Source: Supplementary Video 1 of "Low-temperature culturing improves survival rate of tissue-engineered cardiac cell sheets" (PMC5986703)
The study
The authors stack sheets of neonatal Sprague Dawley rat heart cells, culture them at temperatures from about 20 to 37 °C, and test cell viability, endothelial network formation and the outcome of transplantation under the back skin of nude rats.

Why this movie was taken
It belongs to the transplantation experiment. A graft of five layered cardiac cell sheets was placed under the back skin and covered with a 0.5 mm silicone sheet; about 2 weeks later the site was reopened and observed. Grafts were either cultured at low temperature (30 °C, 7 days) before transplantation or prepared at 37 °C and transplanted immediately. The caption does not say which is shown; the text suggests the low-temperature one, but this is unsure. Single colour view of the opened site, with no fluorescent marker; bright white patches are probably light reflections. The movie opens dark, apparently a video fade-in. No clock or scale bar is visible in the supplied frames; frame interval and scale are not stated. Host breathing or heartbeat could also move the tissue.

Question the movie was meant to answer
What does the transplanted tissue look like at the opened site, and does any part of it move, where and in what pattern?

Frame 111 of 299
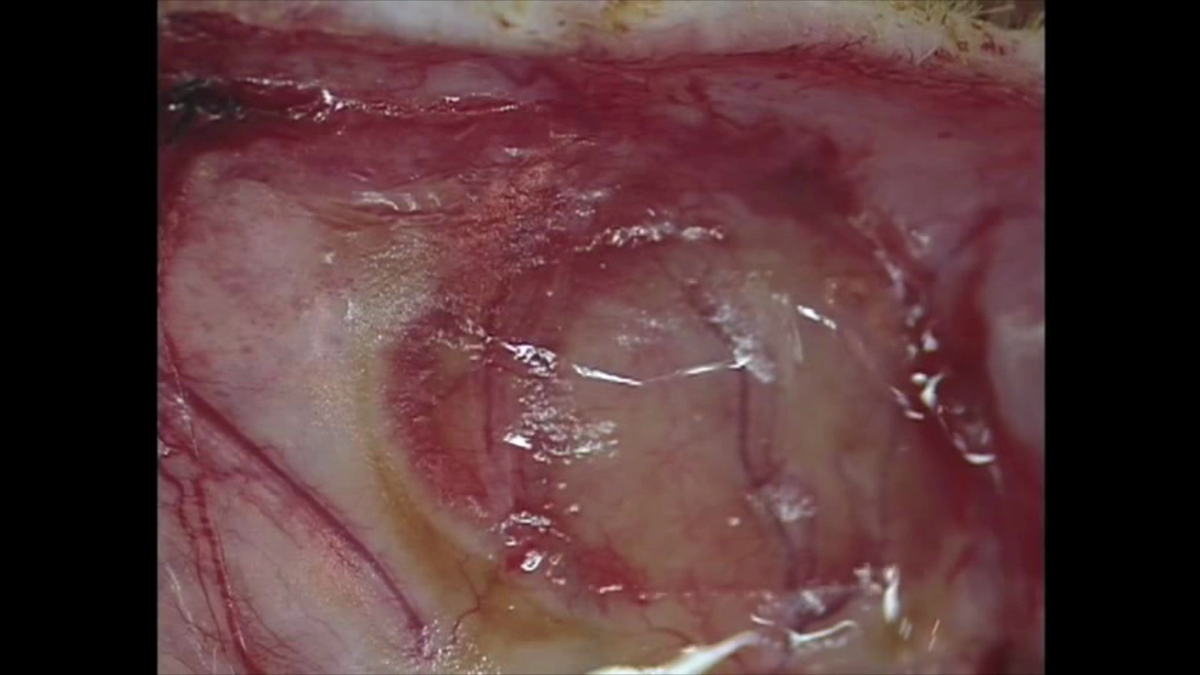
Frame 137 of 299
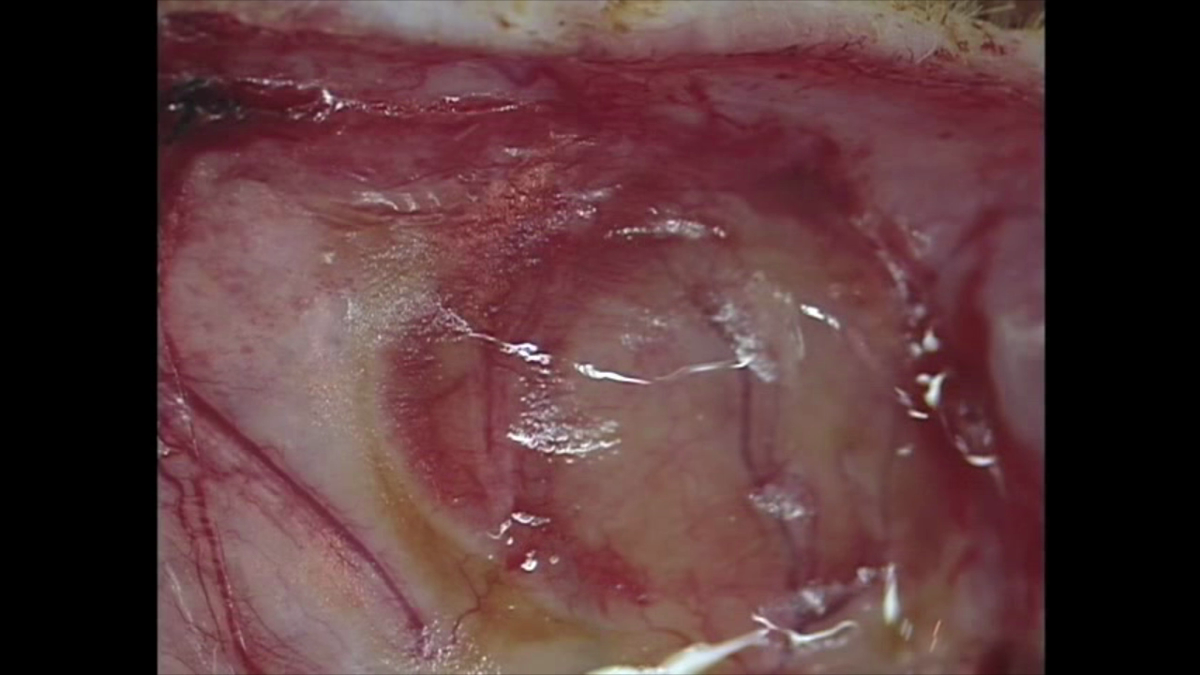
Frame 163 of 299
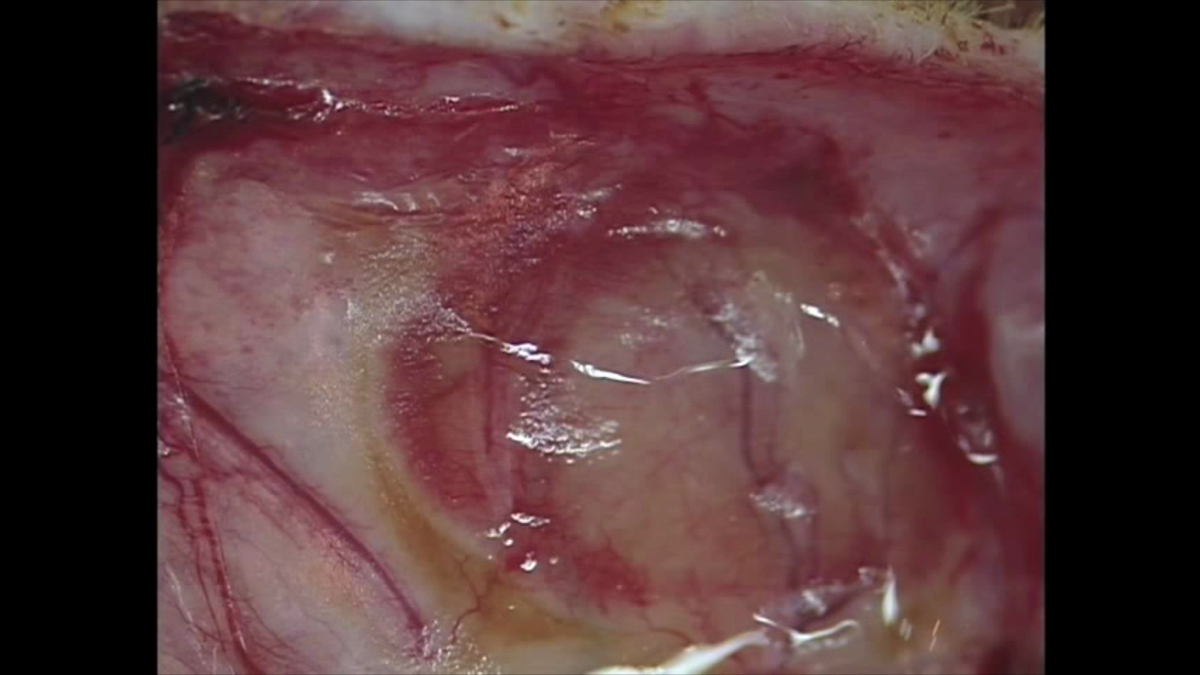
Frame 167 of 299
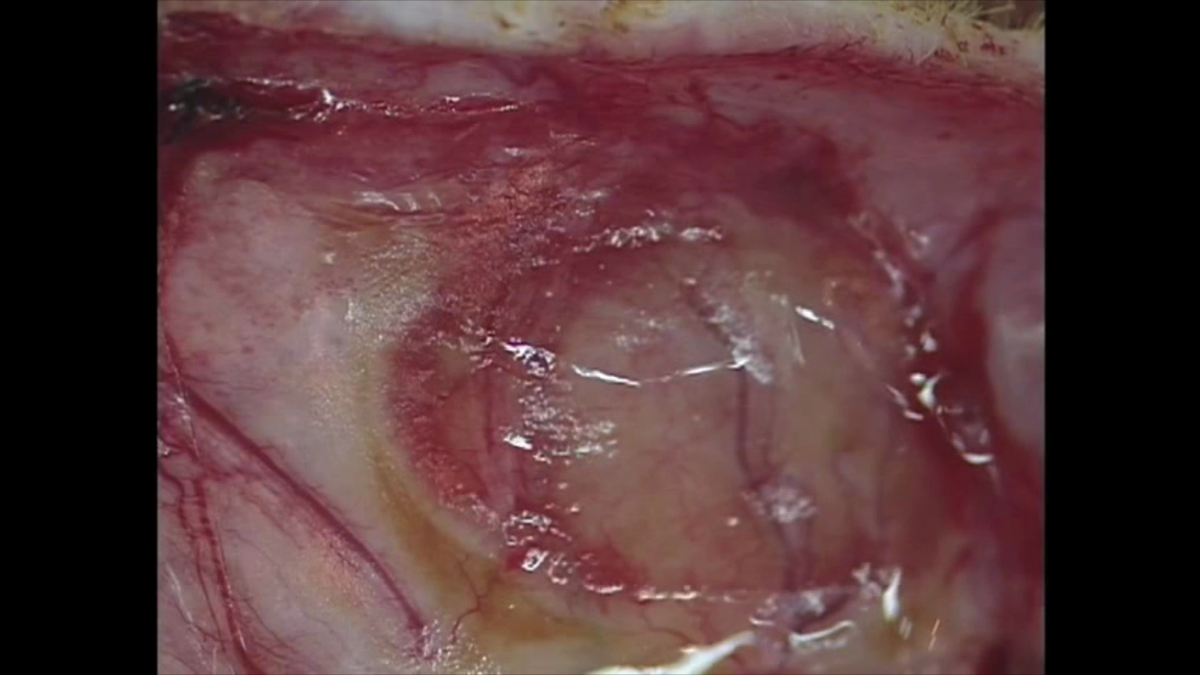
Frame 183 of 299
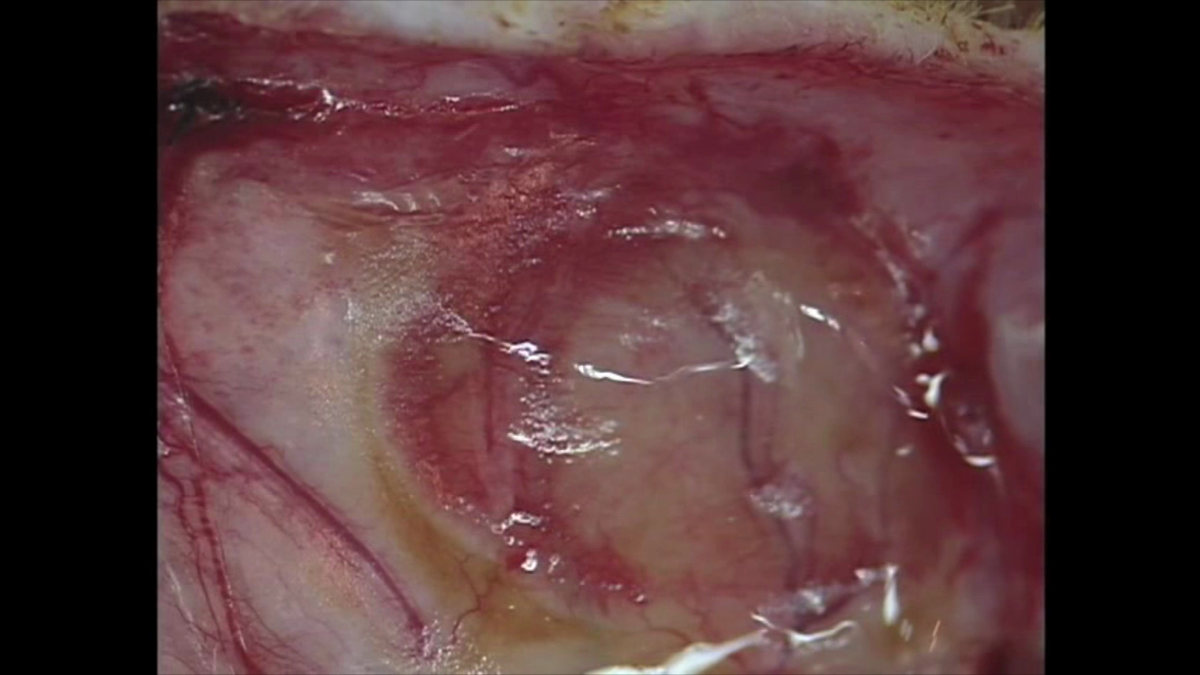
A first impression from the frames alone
A graft-sized patch twitches four times by converging on itself while the neighbouring host bed stays nearly still. Seen: four twitches start near frames 109, 164, 211 and 260. In each, the crescent moves inward while the long vessel over the pale centre moves toward it, and the upper and lower borders approach each other. The cut skin hardly moves and host tissue beside the crescent is only tugged. Inference: shortening inside the patch, most likely surviving coupled cardiomyocytes about two weeks after transplantation. This is probably what the movie was made to show. It is the central result, though the cause isn't proven and the culture group isn't identified.

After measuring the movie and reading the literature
Transplanted heart-cell patch beats and pulls itself inward
In one rat, a graft of heart cells under the skin twitches four times by pulling inward on itself, each time moving first at its upper part and about two frames later at its lower part; the beating is what the authors made the movie to show.

Two tests that would settle the cause cannot be run: no electrogram or breath trace accompanies the clip, and no histology is tied to this patch. The movement is seen; its cardiac origin is inferred.

Neonatal heart cells pace themselves, so a surviving graft should contract on its own, pulling its edges inward and tugging its surroundings. In this one graft, 4 of 4 twitches do that, starting near frames 109, 164, 211 and 260. They are not copied footage. The blood-rich crescent moves right by 3.3 px while the vessel beside it moves left by 2.8 px and the long vessel by 7 px; the upper part comes down and the lower margin rises.

The first reader's description needs two corrections. The host is nearly still only on the left and at the cut edge (0.8-1.7 px); the right-hand bed is carried 3-9 px. The patch does not shorten evenly: the crescent, upper left and left or lower pale zones shrink, the pale right side mostly slides, and the lower left rim is stretched.

The upper graft starts first, and every host or margin site measured starts later, in 4 of 4 beats. Shortening follows the same order within about two frames, and a synthetic simultaneous twitch shows the method does not invent it. A spreading contraction is one reading. Against a simple wave, relaxation does not follow the order, late zones are not stretched first, and the flow-free onset map is noisy. Uneven loading could also explain it.

Breathing is the main rival: its rate could fit and no separate breathing rhythm was found. Convergence within the patch and late-starting host speak against it. Host muscle twitch is unlikely but not excluded.

The paper states the result: 'Pulsating tissue composed of five transplanted myocardial cell sheets', with pulsation confirmed before potentials were recorded. Fig. 4 shows the graft and troponin T-positive cells. The S9 drawing labels graft beat apart from host beat and breath, but its legend speaks of host breathing and heartbeat, and the picture could not be opened. The culture group is implied only.

Beating sheet grafts are well known (PMC8971499; PMC5371992), as is spreading contraction in rat sheets in vitro (PMC5668641). The finding is real and is the authors' own; only the motion map and onset order are added, from one graft.

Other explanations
1. HOST BREATHING, about 0.04. For: interval 47-55 frames is about 36/min if 30 fps (assumed), possible for slow breathing under isoflurane; nothing above 0.07 px was found between twitches although an injected 0.15 px rhythm was recovered; slow breathing at the twitch interval itself was not testable. Against: opposing motion, shortening within the patch, host starting 0.4-3 frames after the upper graft in 4 of 4.
2. HOST SKIN OR BACK MUSCLE TWITCH, about 0.03. For: large right-hand motion; no electrogram. Against: regular repetition, sink inside the patch, right-hand bed lengthens slightly (+0.8 to +0.9%) instead of shortening.
3. HOST HEARTBEAT, under 0.01: a rat heart would beat many times per interval (established knowledge); no such rhythm seen.
4. VIDEO ARTEFACT, camera motion or moving reflections, under 0.01: vessels move as well as glints, motion is non-rigid, beats are not copies.
For the onset order only: a conducted wave, or simultaneous activation with slower build-up in softer or more loaded tissue. See novel case.

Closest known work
Nearest: PMC5986703 (source, opened): states that this graft pulsates. Left as new: only the motion map and the onset order.
PMC8971499 (opened, passages): cites three-layer iPS-derived sheets that survive and beat spontaneously on rat subcutaneous tissue. Same phenomenon; human cells; no motion map in the passages read.
PMC5371992 (opened, passages): iPS-derived sheets round the rat vena cava beat visibly from 2-3 weeks, independent of host pulse, 54 +/- 6 per min at 4 weeks, with separate graft potentials. Different site and cells; has the electrical test this clip lacks.
PMC5668641 (opened, passages): rat cardiac sheets imaged at 32 fps in vitro; beating areas spread through the sheet. Nearest to the onset order, but in a dish and seen in section.
PMC7511828 (search opening only, not opened): motion vectors with field potentials in iPS cardiomyocyte sheets in vitro.

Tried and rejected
Copied beats: rejected. Rigid motion: rejected. False delay from the flow method: rejected with a synthetic simultaneous twitch. Went against or weakened my reading: template matching failed at lower rim, top rim, lower crescent and lower long vessel (jumps of 10-20 px), so the upper-graft timing rests on flow; the flow-free pixel-change onset map kept the top-to-bottom trend (Spearman 0.38-0.51 in 4 beats) but was noisy, and the first two beats agreed poorly with the rest (r 0.26-0.50 in three pairs); relaxation does not follow onset order and no pre-stretch was found; no independent breathing rhythm was located. Not run: speed in m/s (no frame time or scale), electrogram comparison, S9 picture.

